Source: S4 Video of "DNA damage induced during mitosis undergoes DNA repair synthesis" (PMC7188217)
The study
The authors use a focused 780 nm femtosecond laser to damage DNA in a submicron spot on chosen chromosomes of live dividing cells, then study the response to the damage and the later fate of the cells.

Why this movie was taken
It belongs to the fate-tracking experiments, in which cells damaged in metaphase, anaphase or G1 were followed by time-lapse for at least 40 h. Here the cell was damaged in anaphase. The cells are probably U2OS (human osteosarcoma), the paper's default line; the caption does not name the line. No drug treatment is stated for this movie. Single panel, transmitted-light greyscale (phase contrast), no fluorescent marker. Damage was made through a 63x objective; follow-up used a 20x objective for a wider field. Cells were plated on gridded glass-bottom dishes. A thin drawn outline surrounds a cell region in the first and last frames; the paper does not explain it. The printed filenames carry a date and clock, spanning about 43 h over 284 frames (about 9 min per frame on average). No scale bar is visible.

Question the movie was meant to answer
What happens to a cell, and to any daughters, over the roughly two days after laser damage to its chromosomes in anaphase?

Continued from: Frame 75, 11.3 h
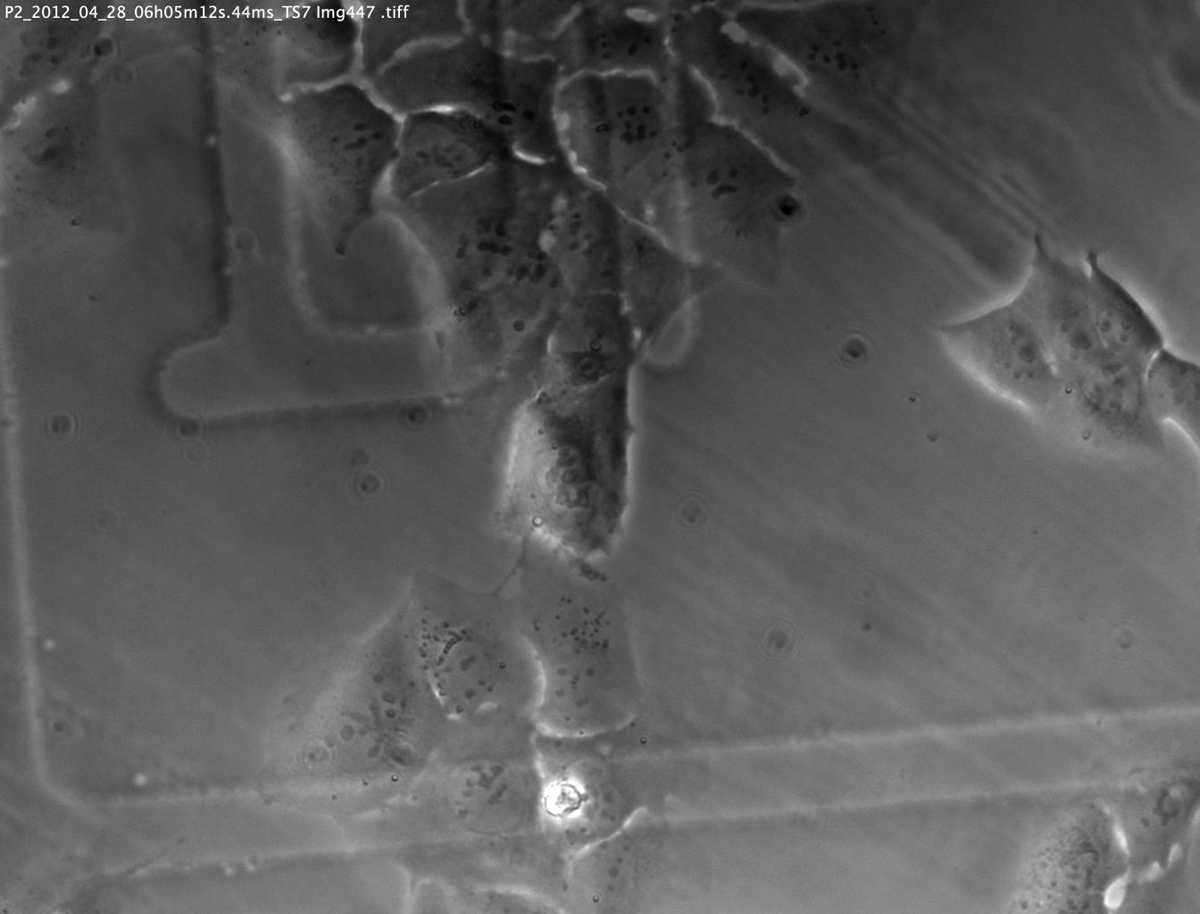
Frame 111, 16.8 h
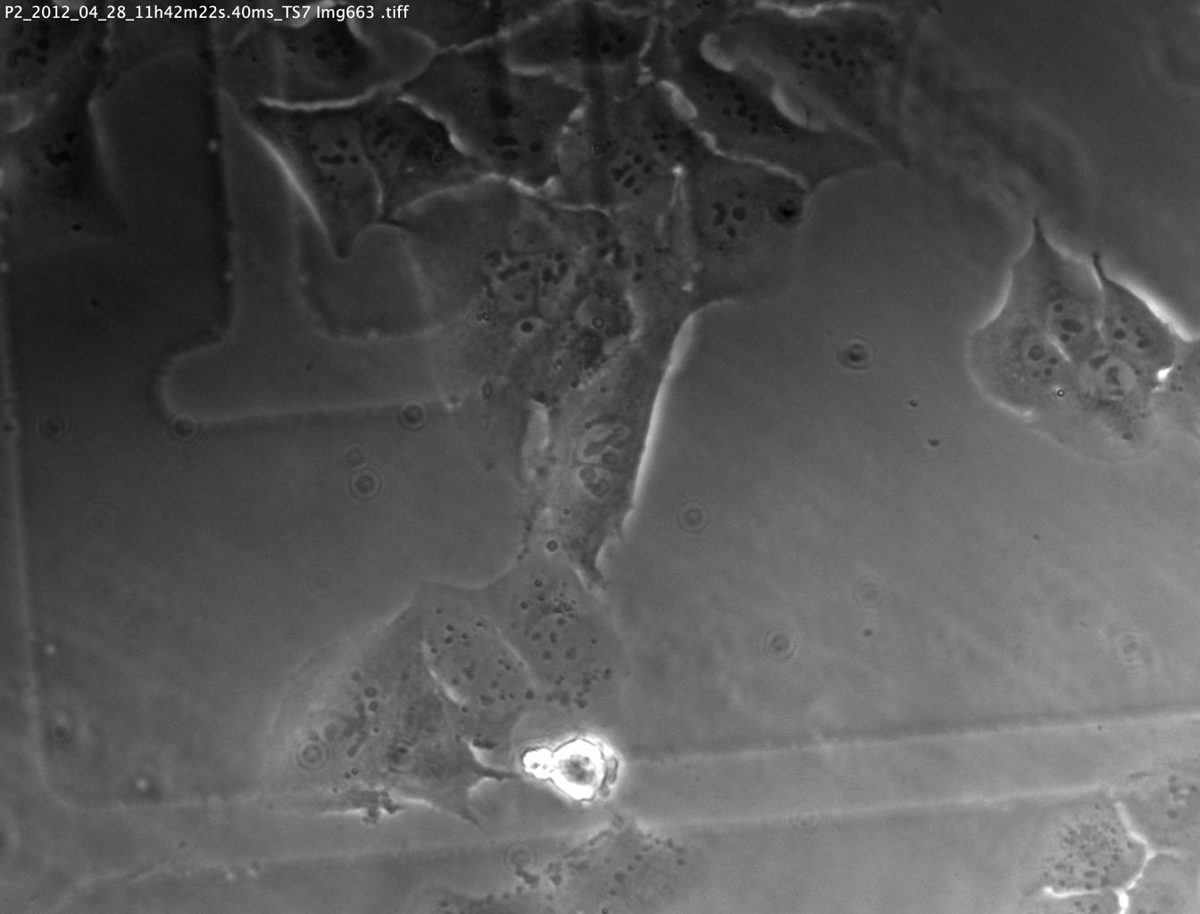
The target flattens over these 5.6 hours by the clock (06:05 to 11:42), so the anaphase damage and the lost furrow have delayed rather than prevented re-spreading. It thins mostly from about 08:25, when its halo shrinks steadily, and stretches between the island and the cells below, with only its outer flank still strongly haloed. As it thins, its two nuclei become plain: adjoining ovals with thick nucleolus-like bodies, parted by a narrow gap that does not extend as a cell border. It shows no mitotic rounding or death. The smaller neighbour at the island end stays distinct, with its rounded nucleus and a granular patch beside it.

The undamaged neighbours below are far more active. One retracts with large bulges by 08:53, is round by 09:49, splits into two rounded lobes by 10:27 and has flattened again soon after, a completed-looking division. The cell carrying the small crumpled body then retracts onto thin fibres by 10:46 and is round by 11:42, probably entering mitosis, though detachment or death is possible. The enlarged bright object is therefore this neighbour plus its passenger.

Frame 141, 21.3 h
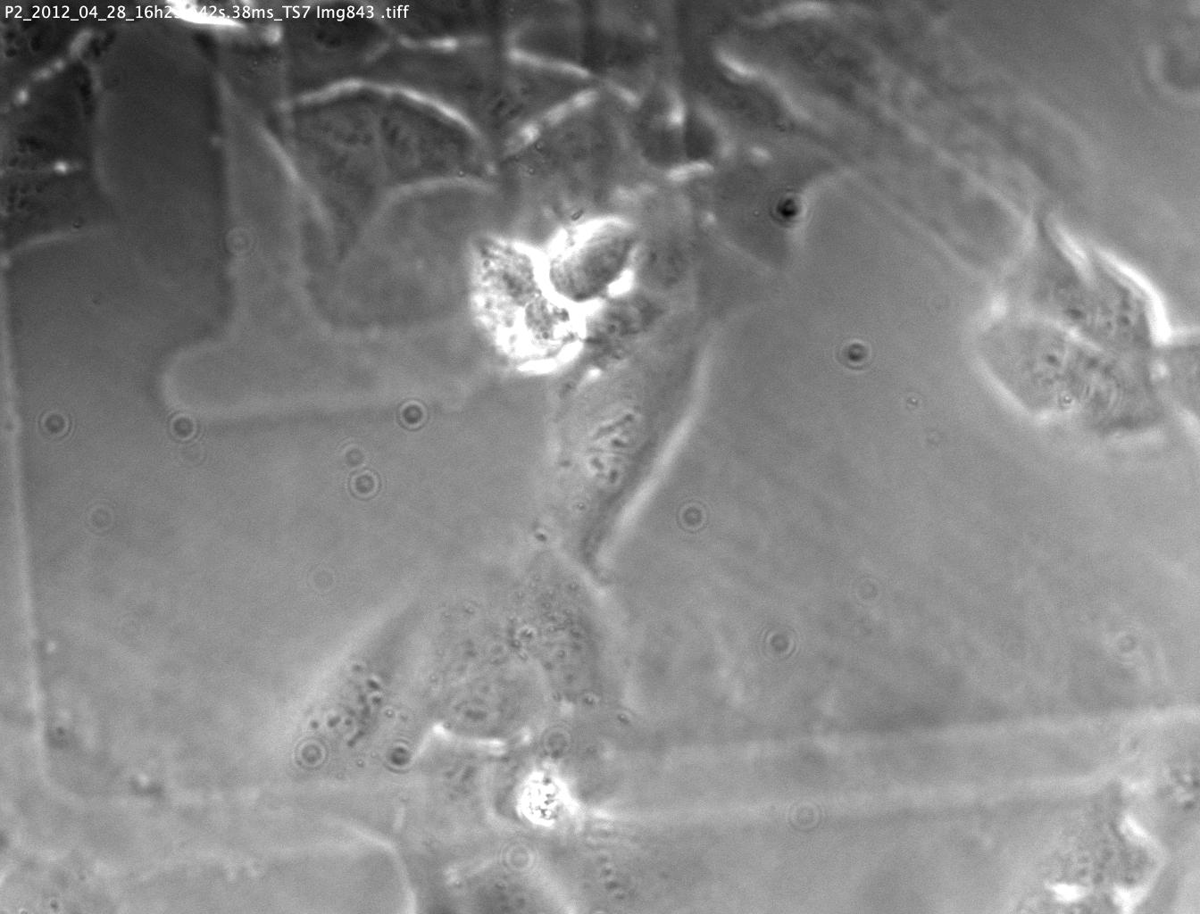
The target stays attached and in interphase from 11:42 to 16:23, its two nuclei distinct until focus is lost in the last frame. Some 21 hours after the movie began this is not yet evidence of arrest, since a full U2OS cycle usually takes about a day or more.

Its neighbours keep cycling. The round cell below forms separate lobes by 12:29 and re-flattens over the next two hours, supporting mitosis; its crumpled passenger remains, so is probably dead. A large flat neighbour with many nucleolus-like bodies, beside the target's island end, rounds between 13:16 and 14:03, stays spherical through 15:37, then becomes several blebbing lobes. This is probably cleavage, perhaps into more than two parts, though death is possible. The long rounding suggests a spindle-checkpoint delay, perhaps from excess chromosomes.

The dark, granular patch between this cell and the target belongs to the small neighbour that has sat at the island end since the first frame. Its rounded nucleus lies beside the patch, so it is not a second daughter of the target.

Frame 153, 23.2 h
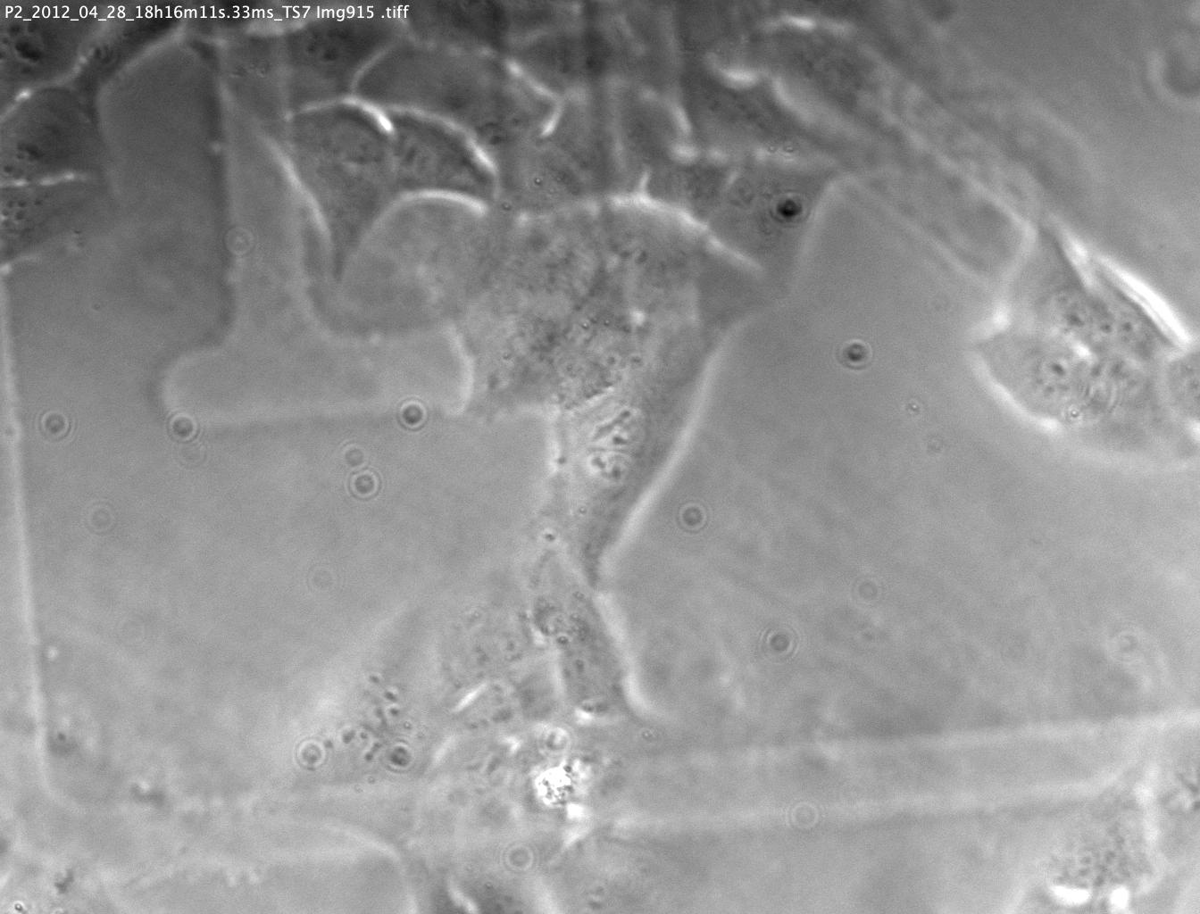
The large neighbour at the target's island end leaves mitosis alive and re-spreads within about two hours by the clock (16:23 to 18:16), which argues against the death considered earlier. Its bright, blebbing lobes collapse quickly: by 21.6 h they are flatter masses divided by a bright cleft, and by 22.3 h the cleft has mostly faded. Slower spreading then forms a thin granular sheet with a smooth arched edge against the island. Cortical tension is probably falling as adhesions and actin-driven edges take over. With no border visible across the sheet, either the daughters flattened tightly together or the furrow regressed, leaving one multinucleate cell.

The small granular neighbour beside the target is overlapped by this spreading sheet and becomes hard to outline.

The target remains flat and attached about 23 hours after the movie began, with its two nuclei again sharp enough to separate and no rounding or death. Below it, the crumpled bright body shrinks and becomes more irregular, again fitting dead remains on a living cell.

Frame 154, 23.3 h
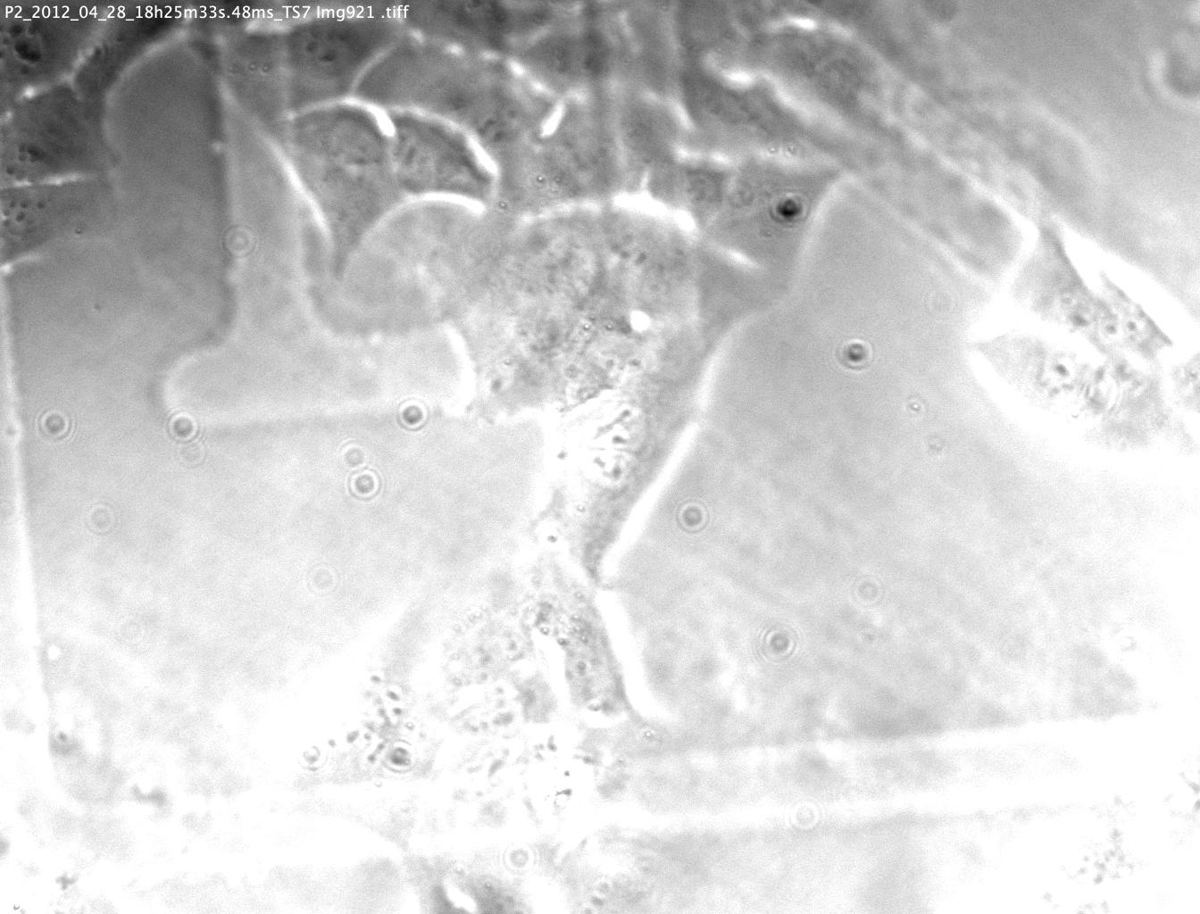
The target does not visibly change over these nine minutes by the clock (18:16 to 18:25). It stays attached and flat in interphase, about 23 hours after the movie began. Its two nuclei with dark, nucleolus-like bodies persist, and its free flank holds the same line, with no mitotic rounding or blebbing. The strong brightening is a whole-field illumination change, so the brighter flank does not mean the cell is thickening.

The sheet formed by the recently divided neighbour keeps its arched edge against the island and its granular interior. Its fast re-spreading is therefore probably largely over, though nine minutes is too short to exclude slow flattening. Still no border crosses it, so whether its furrow regressed remains open.

The crumpled body below is lost in overexposure and cannot be judged. The island cells keep their contacts, and the bare substrate beside them, crossed by what are probably engraved grid marks, shows no clear cell advance.

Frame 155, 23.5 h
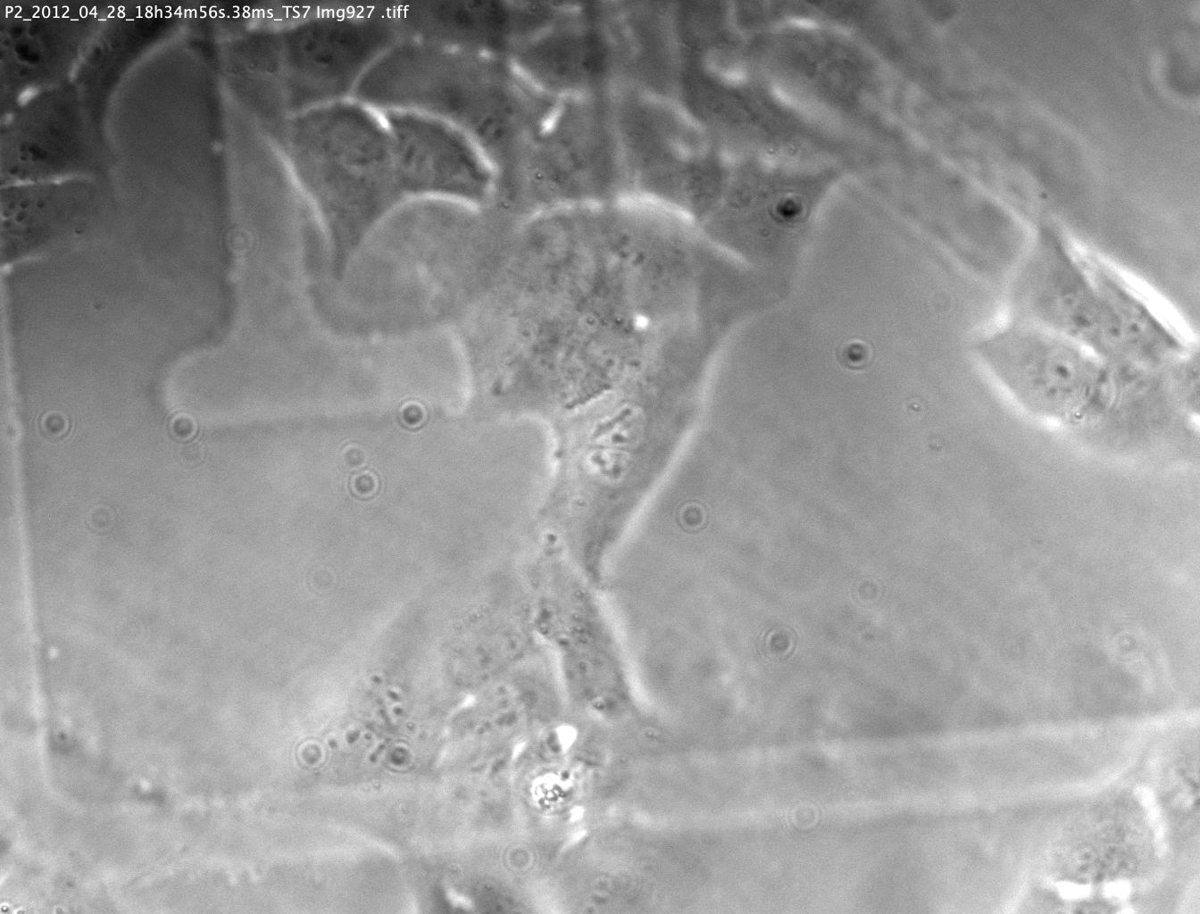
The target does not visibly change over these nine minutes by the clock (18:25 to 18:34), so it remains alive, attached and in interphase about 23.5 hours after the movie began. The whole field darkens because the illumination drops, and with the glare gone its nuclei read clearly: two closely apposed ovals, each with its own rim and dark nucleolus-like bodies, divided by a thin line that stops at the nuclei. This supports two nuclei sharing one cytoplasm, as furrow regression would leave, better than one misshapen nucleus. Neither mitotic rounding nor blebbing has begun.

The re-spread neighbour keeps its arched edge against the island and its granular sheet, still with no border across it, so failed cleavage remains possible there too. Below, the crumpled body reappears as a small, refractile, granular cluster with bright fragments around it, again fitting dead remains on living cells. The island cells hold their contacts, and none visibly advances onto the bare substrate.

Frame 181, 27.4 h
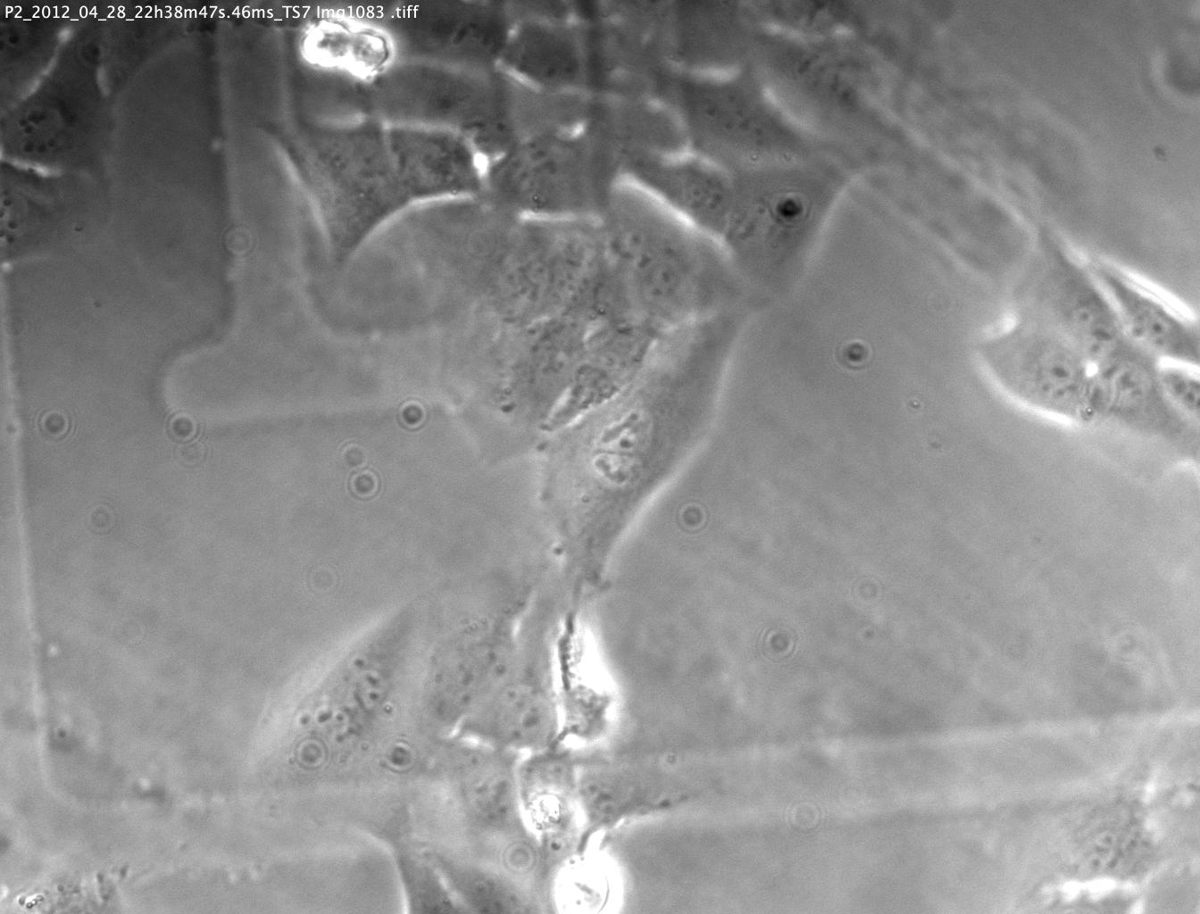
The target stays flat, alive and in interphase about 27.5 hours after the movie began (18:34 to 22:38), without mitotic rounding. Its two nuclei stay pressed together, each with the same nucleolus-like bodies, so they neither fuse nor move apart.

The re-spread neighbour's sheet pushes a thin edge alongside it, and a clearer border now separates the two. Several nucleolus-bearing regions show within the sheet, fitting a multinucleate cell or packed daughters, and a compact dark granular cell lies between it and the target.

The slender cell below narrows from 19:59, becomes strongly phase-bright by 20:36, then shortens into a wrinkled wedge on a thin tether. Actomyosin contraction and adhesion loss probably drive this; it is slow and irregular for mitotic rounding, so death is possible. Meanwhile an island cell is round by 22:01 and two-lobed by 22:38, consistent with division. A cell beneath the crumpled remains also rounds up, and by 22:38 a dark bar crosses its middle like a metaphase plate.

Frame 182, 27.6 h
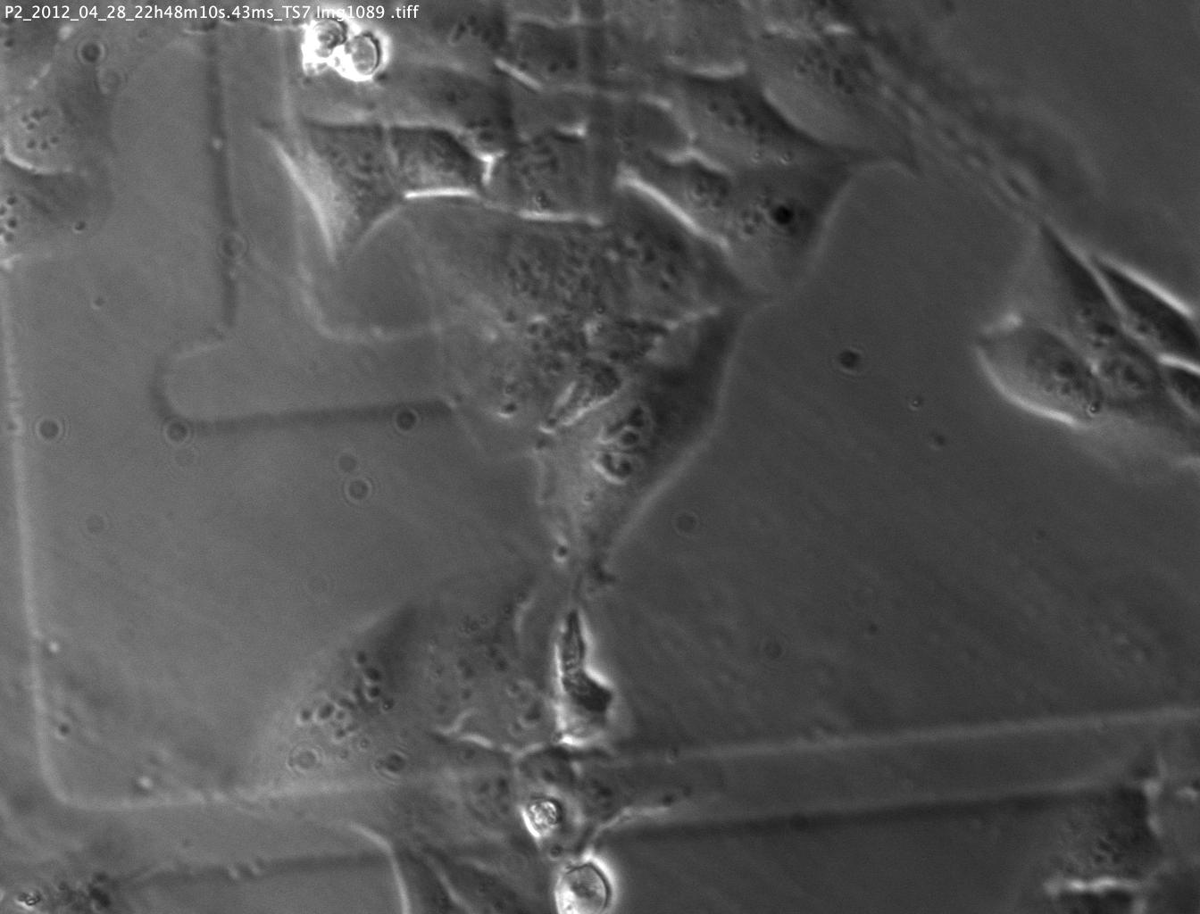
The target does not visibly change over these nine minutes by the clock (22:38 to 22:48), so it remains flat, attached and in interphase about 27.7 hours after the movie began. Its two abutting nuclei, each with dark, nucleolus-like bodies, keep their shapes despite a change in focus and lighting, again supporting a binucleate cell over one deeply cleft nucleus.

The undamaged island cell separates further: its two bright lobes are now rounder, with a clearer cleft between them, supporting cleavage into two daughters that have not yet flattened. The cell beneath the crumpled remains stays round and smooth-edged with a dark mass near its centre, consistent with metaphase chromosomes.

The wrinkled, wedge-shaped cell stays contracted around a dense, dark body, neither rounding nor re-spreading. This keeps death possible; its weaker glare follows the darker exposure and is not evidence of flattening.

